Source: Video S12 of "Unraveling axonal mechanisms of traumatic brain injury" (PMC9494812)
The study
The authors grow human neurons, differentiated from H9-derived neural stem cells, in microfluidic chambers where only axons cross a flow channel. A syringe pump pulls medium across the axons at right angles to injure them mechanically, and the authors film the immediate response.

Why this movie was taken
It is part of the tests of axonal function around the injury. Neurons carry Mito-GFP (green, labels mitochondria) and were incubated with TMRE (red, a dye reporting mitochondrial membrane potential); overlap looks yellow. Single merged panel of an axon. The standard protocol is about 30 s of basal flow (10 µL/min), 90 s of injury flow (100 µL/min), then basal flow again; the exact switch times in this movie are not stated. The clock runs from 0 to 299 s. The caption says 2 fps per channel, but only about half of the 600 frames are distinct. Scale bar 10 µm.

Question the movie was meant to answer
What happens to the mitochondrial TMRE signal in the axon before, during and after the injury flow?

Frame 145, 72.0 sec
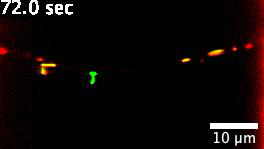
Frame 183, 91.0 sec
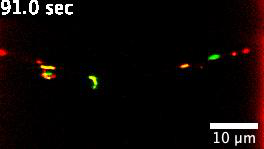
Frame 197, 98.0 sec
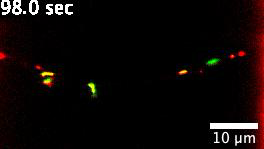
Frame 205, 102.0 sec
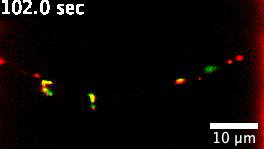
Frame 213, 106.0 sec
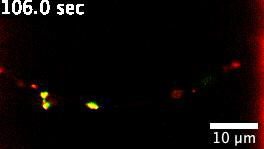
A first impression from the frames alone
The organelle at the tear site may have been mechanically split, and is the one that ends persistently TMRE-poor. Seen: the end-side organelle is a straight rod of roughly 3 µm early. At 72-76.5 s and again at 102-102.5 s its signal is continuous with the cluster as an F or C shape, and it is short and compact by 106 s. The cluster is swept away near 108 s. The remainder stays polarised at first but weakens from about 168 s and is the only clear Mito-GFP organelle TMRE-poor in sharp final frames. Inference: part of one mitochondrion may have been drawn into the loose process and torn off without immediate depolarisation, or local membrane injury at the torn process may have let calcium in and caused a delayed decline. The notes treat the tear and the late deficit separately; the shared location suggests a link, from one case only.

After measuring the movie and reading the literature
Lost piece was probably a separate mitochondrion
In one filmed axon, flow swept away a loose body carrying charged mitochondrial material; brightness and gap measurements make it more likely a separate body than a torn half of its neighbour, and nothing ties the neighbour's later dye loss to the tear.

Three limits come first. The event occurs once. Pixels are clipped. No membrane, calcium or uninjured TMRE movie was available to test cause.

The loss is real. A fluttering body beside the end-side rod, green for Mito-GFP and red for TMRE, is swept away at frames 216-217 (about 108 s). It moves so fast that its green and red images lie 3-4 um apart.

Whether it was half of the rod is another matter. The two look joined in green in 5 of 10 frames at 72-76.5 s. From then until release, 51 of 63 frames have a deep green gap and 1 of 63 looks joined. The red channel speaks less clearly: 21 of 62 frames have such a gap and 14 of 62 look joined. Overlap in projection explains this without continuity, but a tubule too thin to see is not excluded.

GFP amounts also favour two bodies. The cluster gains about 5.5k units between 60 and 72 s while the rod loses 0.8k and keeps its length. Around release the rod loses 2.0k, or 20%, far less than the cluster's 8.8-11.8k; the middle organelle also loses 20% and compacts. It is not a perfect control, since a dot appears below it briefly. Against my reading, the rod's thresholded area drops near release. Because the measuring window changes there, I do not claim that no GFP was lost.

The late TMRE decline is real in this one remnant, and focus is an unlikely cause. It starts about 25 s after release and ends at 0.42 of its initial value, near the mean of about 0.5 plotted for both control and injured axons in Fig. 7I. The courses differ, however: the rod stays high until 120 s, and initial clipping hides part of its fall. The middle organelle ends at 0.84, which favours something local to the rod. Two of the three other organelles clearly lost TMRE more deeply and recovered, but both dips began before the release. They show that depolarisation does not require a tear, not that late deficits are common.

Fig. 7I shows this very axon, with the body present at 20.5 s and absent at 113 s, without comment in the passages read. Force-driven mitochondrial division and spontaneous TMRM fluctuation are published. What remains is one unremarked loss of a polarised body; the split and any causal link to the later decline are untested. I score it low.

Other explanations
1. One branched mitochondrion torn apart (about 12%). For: joined shape in 5 of 10 green frames at 72-76.5 s; red often continuous; area loss near release. Against: 51 of 63 green frames with a deep gap; cluster GFP appears without equal rod loss; B shows the same 20% GFP loss.
2. A minor fragment of A torn with a separate body (about 8%). For: 2.0k rod loss. Against: same share lost by B. Undetermined between readings: about 10%.
3. Late TMRE fall caused by local membrane tear and calcium (about 20%). For: A ends lower than B; begins about 25 s after release. Against: gradual and uneven; no calcium or permeability data here. B and D depolarised more deeply and recovered, but both dips began before release, so they show loss without a tear and do not test losses after one.
4. Late fall from focus or chromatic offset (about 10%). For: B drops from about 0.95 to 0.5 in a brief focus jump at 215 s. Against: A's GFP mean is mostly 175-192, its red neighbour stays lit, and late correlation with GFP is weak (r = 0.28).
5. Late cause undetermined: about 25%.
Compression blur may also fill small gaps.

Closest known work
Nearest opened: PMC10998583 (passages): tensile force pulls out and separates a mitochondrial tail, with DRP1; closest to the proposed split, but optogenetic, without flow or a torn axonal process.
PMC5679753 (passages): external force triggers mitochondrial division; not in flow-injured axons.
PMC8209475 (passages): axotomy shortens axonal mitochondria through Drp1; notes that axonal mitochondria sometimes overlap in images; no shedding in passages read.
PMC3587568 (passages): single neuronal mitochondria fluctuate spontaneously in TMRM, as B and D may do here.
PMC8612704 (passages): depolarisation before calcium influx hours after axotomy.
PMC12599881 (abstract only): mitochondria shed by optic nerve axons, not torn by flow.
PMC9494812 (passages; Fig. 7): source.
Left as new: only one unremarked loss of a TMRE-positive body under flow, without evidence of a split.

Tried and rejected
Merged colour for continuity: rejected, channels are exposed at different times (frame 217).
GFP conservation: fails, total green rises from 17k to 23k; consistent with cluster material coming into view, but it weakens any bookkeeping.
No step at release, claimed in my first draft: withdrawn, because the window changes at frame 218 and mask area does fall.
Saddle as proof of separation: narrowed. It detects frames that look joined, but cannot tell overlap from a junction.
'Late fade matches controls': narrowed to the end value only.
Focus as cause of A's fall: not favoured.
First C and D tracking failed (D locked on the scale bar); redone in a check.

